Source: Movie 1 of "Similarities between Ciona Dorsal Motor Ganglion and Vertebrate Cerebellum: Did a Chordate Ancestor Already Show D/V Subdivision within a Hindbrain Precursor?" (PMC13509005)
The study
The authors combine the published Ciona larval connectome with behaviour, gene expression, drug treatment and calcium imaging to examine the motor ganglion, a part of the central nervous system, and the peripheral sensory neurons that connect to it.

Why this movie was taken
To test one group of these neurons, the pATENs (posterior apical trunk epidermal neurons), located dorsally in the trunk. Three Ciona robusta larvae, each about 1 mm long, are shown in three side-by-side greyscale panels. A fine probe is brought to the dorsal region containing the pATENs. No fluorescent marker or treatment is mentioned. White arrows appear to mark the probe or touch site; the caption does not explain them. Plays in real time; no clock or scale bar. The clips seem to differ in length, and a panel goes black when its clip ends.

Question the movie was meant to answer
What, if anything, does a larva do when this region is touched?

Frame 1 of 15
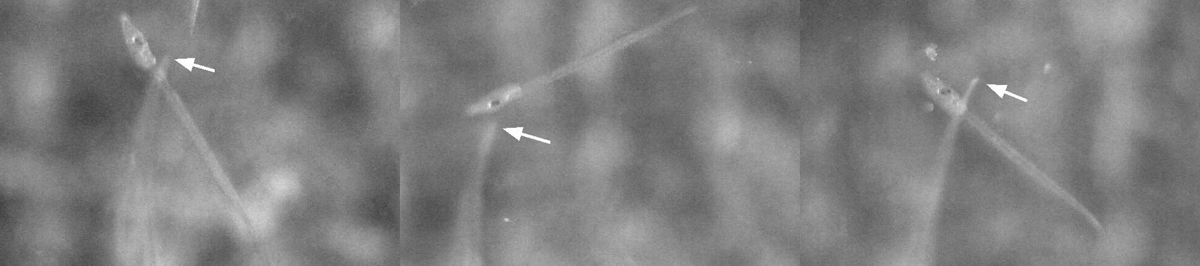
Each of these three Ciona larvae has a compact trunk housing the brain and a long tail that serves as its only swimming organ. In the tail, a notochord acts as a flexible rod between left and right muscle bands. From other work, motor neurons in the motor ganglion, in the rear of the trunk near the tail base, drive these bands: alternating contractions give swimming, and a strong one-sided contraction gives a flick. Dark spots in the trunk are probably the pigment of the otolith and ocellus, the brain's gravity and light sensors.

The pATENs are sensory neurons in the dorsal trunk epidermis, and they connect to the motor ganglion. The experiment asks whether touching their region changes what the tail does. A touch could also deform neighbouring epidermal neurons or push the whole body, so a response would not by itself identify the pATENs as the source.

At this moment all three larvae hold their tails extended and nearly straight, with no flexion or beating blur, so they are probably at rest. The probe overlaps the rear trunk or tail base in two larvae and stops just short of the trunk in the middle one. Overlap in projection does not prove contact, so this is best taken as the baseline posture.

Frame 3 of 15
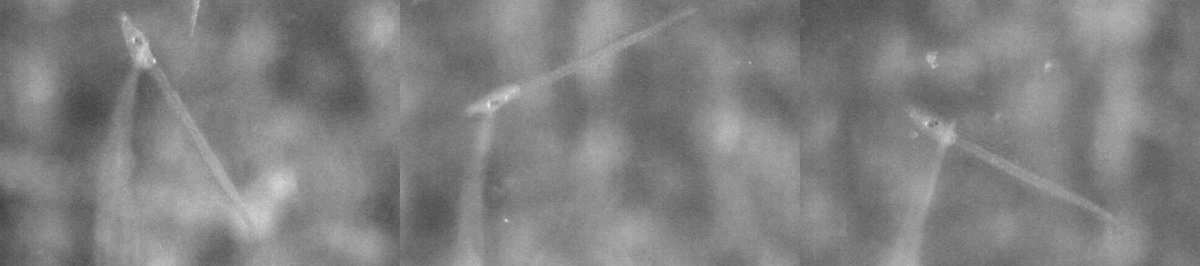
None of the three larvae answers the probe with a strong tail flick or swimming. Each tail stays extended and nearly straight, so there is no sign that the motor ganglion has driven a strong contraction on either side.

The right larva does move as the probe works against its rear trunk, which makes real contact likely in this animal. Its tail swings by about 14 degrees while the trunk turns only about half as far, leaving a slight angle at the tail base. The tail itself stays straight, and the angle lies where the probe presses, so a passive push that flexes the body at that joint is the simplest reading. A weak contraction near the tail base, or a small roll of the body, could look the same. In the middle larva the probe now meets the trunk outline, and in the left larva its tip has drawn back from across the tail base to the rear trunk; neither body moves much.

Sensory neurons may not yet have been deformed enough, or their input may be too weak to trigger movement. Brief movements between frames could be missed, and silent neural activity would not show here.

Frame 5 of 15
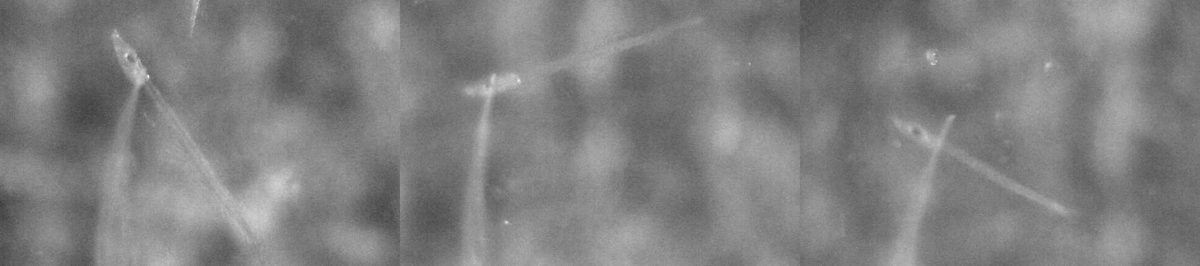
The motor ganglion still shows no clear sign of driving a flick or swimming, although the probe is now pressed further across two trunks. In the middle larva the probe backs off and then returns across the mid-trunk; trunk and tail turn together by roughly ten degrees and the body blurs. That fits a passive push that tilts it out of focus, with the notochord keeping the tail in line. The left larva shifts only slightly.

The right larva may be starting to respond. The probe crosses its trunk near the pigment spots, then lies across the tail base, and the visible tail is now about 17% shorter while the trunk keeps its length and focus. The notochord should not let the tail shorten, and a tilt of the whole body would shorten the trunk too. The tail has therefore probably angled or curved out of the plane of view, with its far end brightening as it turns toward or away from us. If the dorsal side faces the probe, we see the animal from the side, and a left-right bend would lie in just that direction. Muscle on one side may have begun to contract, although the probe lies at the tail base and could have pushed the tail out of plane.

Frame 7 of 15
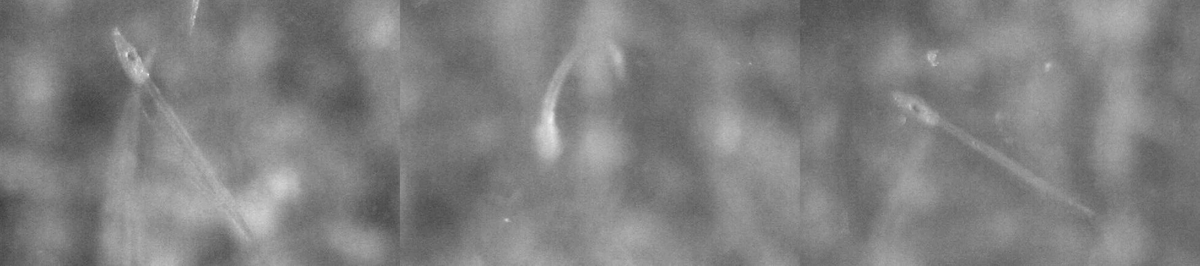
The motor ganglion has now probably driven strong one-sided tail contractions in two of the three larvae. When muscle on one side shortens, the notochord resists compression and the tail bends. The right larva curls its tail into a deep hook, then lies straight again near its starting place. The probe sits under the arch and may have forced some of the bend, but the curl extends well beyond it, which favours active contraction.

The middle larva bends while the probe still lies on its trunk: the trunk keeps its length and focus, but the tail looks less than half as long and ends in a bright, blurred tip. The tail itself must therefore be bending toward or away from us, as a left-right stroke would in a larva seen from the side. The larva then moves off and folds into an arch, with the faint, out-of-focus probe left about a sixth of a body length away. A bend without a probe against it is the clearest evidence for muscle action so far. Single views of each bend cannot separate a flick from part of a swimming stroke.

The left larva stays straight as the probe slides out of focus across its tail base and then back to the rear trunk, perhaps because contact or sensory input was too weak. The responses follow probing, but do not show that the pATENs triggered them.

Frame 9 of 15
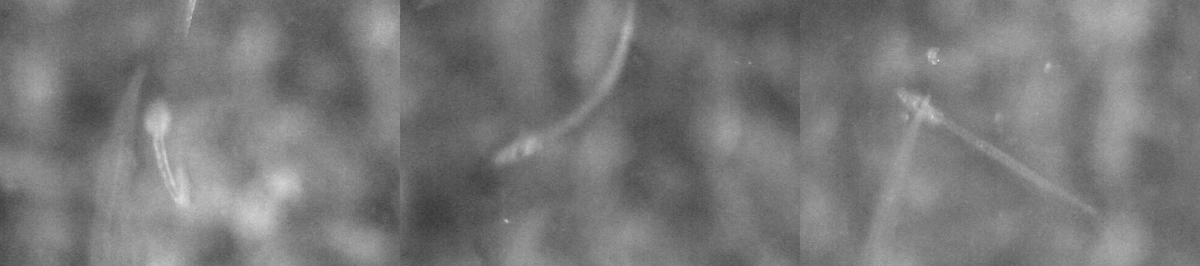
The left larva now joins the response, probably through a strong tail contraction driven by the motor ganglion. The probe first presses on its rear trunk, tilting the trunk out of focus while the tail stays straight. The larva then lies clear of the probe, about a quarter of a body length from where its trunk was, with the end of its tail hooked back sharply. Tilt explains some of the shortening, but not the hook, which has no probe against it. Its earlier stillness was therefore not an inability to respond; contact or sensory input may have been too weak.

The middle larva curls into a tight C, then opens into a broad arc bent the opposite way. The faint probe remains in view but stays about a third, then about a quarter, of a body length from the larva, so it cannot be forcing these shapes. The reversal suggests alternating left and right contractions, as in swimming, although rolling over could also reverse the apparent bend.

The right larva stays straight and nearly still while the probe crosses its tail base and then its trunk, perhaps because contact is light or misplaced, or because its circuit responds less after the earlier bend.

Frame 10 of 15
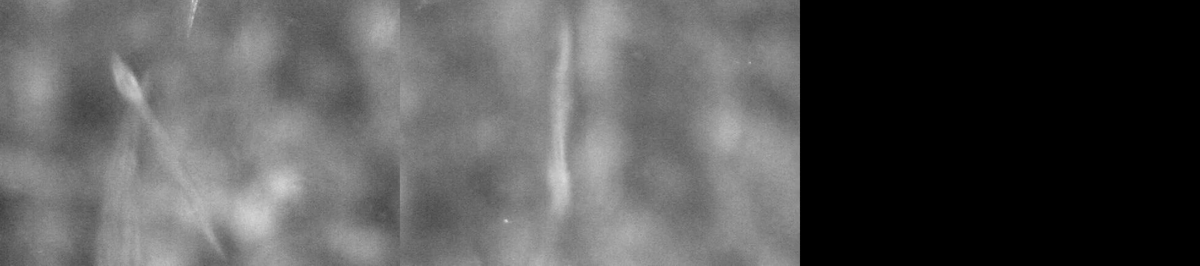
The contraction in the left larva was brief. Its sharply hooked tail is now straight again and close to full length, so the muscle that bent it has relaxed. The notochord's elastic recoil probably helped, perhaps with contraction of the opposite muscle band. The trunk has also moved and turned, either from the tail stroke or from the probe, which again overlaps the rear trunk and tail base. No new bend accompanies this overlap, so contact may be too light or too recent, or the circuit may be briefly less responsive.

The middle larva has gone from a broad arc to a nearly straight, slightly wavy tail, and its body has turned and shifted. It bent and turned while the probe was clear of it, which supports self-generated movement, but this posture could be a pause or a moment between strokes. The faint probe now reaches the front of the trunk, so the larva may be receiving a fresh touch, although overlap does not prove contact. Its blur suggests that it has left the plane of focus.

The right larva's clip has ended, and it was last seen straight and still under the probe.

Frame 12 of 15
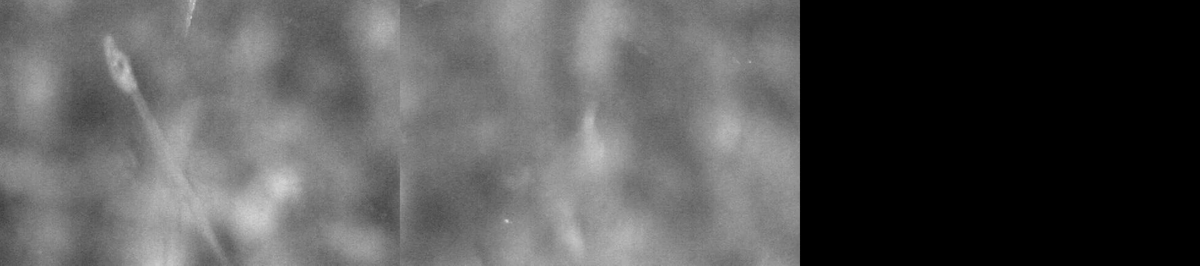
The middle larva is still moving: its nearly straight tail curls into a tight, blurred loop, then the body opens into what looks like a long S. A stiff push would not easily wrap the tail into a loop, so the motor ganglion probably drove another strong contraction. The earlier straight posture was therefore more likely a moment between bends than the end of the response. The S has two bright stretches joined by a fainter middle part, so they are probably one body bent in opposite directions along its length, as when a swimming wave runs down the tail. The larva is too blurred to tell trunk from tail with certainty.

The probe lies faintly behind the loop, about an eighth of a body length away. Since it had just overlapped the front of the trunk, renewed touch could have triggered this curl, but it is not forcing the shape.

The left larva stays straight. Its trunk turns slightly and comes into focus, showing dark pigment, while the probe shifts from the rear trunk to across the tail. This fits passive tilting, with no sign of a second contraction.

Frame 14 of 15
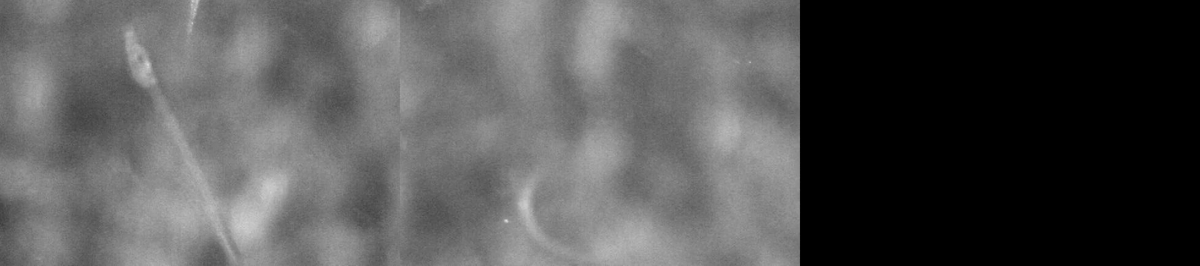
The middle larva is still driving its tail. The blurred S has become a C-shaped arc that runs to the edge of the view, lying roughly a fifth of a body length away, and the arc persists with only slight opening and drift. No probe is visible beside it, so contraction of muscle on one side probably made the bend. Intact Ciona larvae have been measured swimming at about 12 tail beats a second (PMC2822779), so these two similar views could catch the same phase of repeated strokes as easily as one sustained contraction. The change from an S to a C fits a tail still bending by its own muscle.

The left larva shows no second flick. Large, curved, blurred bands briefly appear across its distal tail, then vanish, while the visible tail stays straight and the trunk shifts slightly. The bands are much broader than a larval tail and the probe is no longer seen, so they are probably a disturbance from moving the probe, and the shift fits passive displacement. If this stimulus reached sensory neurons, it did not trigger a visible contraction.

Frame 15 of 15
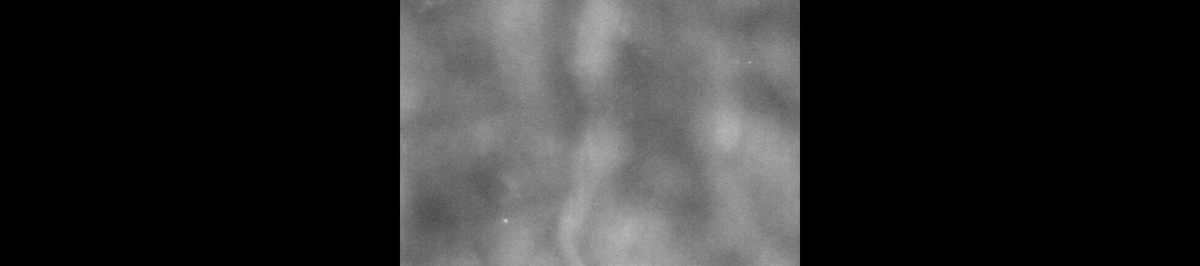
The middle larva has released its tight bend and is probably still swimming or drifting. The C-shaped arc is gone, and a faint, shallow, slightly wavy curve now lies roughly a fifth of a body length away and runs to the edge of the view. The contracted muscle band has therefore probably relaxed, with notochord recoil or the opposite band helping to open the tail. This makes the C more likely a passing phase than a prolonged hold, though the larva is too blurred to tell a swimming stroke from coasting. No probe is evident.

The left clip has ended, with that larva last seen straight after a single visible fold.

Across the movie, every larva bent its tail at least once after probing, briefly in two and repeatedly in the middle one. That fits touch input reaching the motor ganglion, but several contacts produced no visible response. Without touches elsewhere or recordings of the neurons, the pATENs remain only a plausible source.

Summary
In Ciona larvae, sensory neurons in the trunk skin connect to the motor ganglion, which drives left and right tail muscles. In the published connectome the pATENs mainly contact ascending neurons of the motor ganglion, probably through electrical synapses (PMC11419600). The notochord resists shortening, so one-sided contraction bends the tail and alternating contractions produce swimming.

There is no clock, so times are frame numbers. In frames 1–4 all three larvae kept their tails straight as the probe met or crossed their trunks, and the body turns fit passive pushing. In frame 5 the right tail, but not its trunk, looked shorter, perhaps the start of a bend out of view. In frame 6 the right larva curled its tail and the middle larva bent its tail out of the plane under the probe. By frame 7 the right larva was straight again and the middle larva had arched clear of the probe. In frame 9 the left larva lay hooked and clear of the probe, and by frame 10 it was straight. It showed no second bend before its clip ended.

The middle larva bent repeatedly, reversed its apparent curvature by frame 9, looped (frame 11), formed a probable S (frame 12) and ended in a blurred shallow curve (frame 15). This is probably swimming. The bends imply motor ganglion output, although no neural activity was recorded.

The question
The movie answers this partly. After probing of the dorsal trunk region, every larva bent its tail at least once, and the middle larva moved away with repeated bends that probably represent swimming. The best evidence is frames 7–9, where the middle and left tails bend while the probe lies clear of them. The right larva's curl is weaker evidence because the probe lay beneath it.

The response was not reliable: frames 1–4 and later contacts in the left and right larvae produced no strong visible contraction. Contact is hard to judge in projection, and there is no untouched larva or touch elsewhere for comparison. The movie therefore supports touch-evoked movement without showing that pATENs caused it.

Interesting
1. Several apparent contacts failed before a bend, and the left and right larvae stayed straight under later contact. This could mean a high mechanical threshold, summation of touches, or reduced responsiveness afterwards. Other authors found a metabotropic glutamate receptor in pATENs and other epidermal sensory neurons, and speculated that it dampens the touch response (PMC11419600). Confidence is low, because contact force is unknown. Calibrated, repeated touches at set intervals, with and without that receptor blocked, would separate these.

2. The left and right larvae each showed one brief bend, whereas the middle larva kept moving. Touch might trigger either a flick or a longer swimming bout, depending on strength or circuit state. I am fairly confident of the difference, but not of its cause: the probe followed the middle larva and overlapped its trunk again in frame 10, just before the loop, so renewed touch could have prolonged the movement. High-speed video after a single touch, with motor neuron calcium imaging, would test this.

3. The end of the left tail hooks back sharply (frame 9), then recovers quickly. The notochord may tolerate very sharp bending and help restore the tail by recoil. Confidence is low, because the tail is also foreshortened, which makes a bend look tighter than it is. Two-angle imaging, and bending tests on larvae with paralysed muscles, would help.

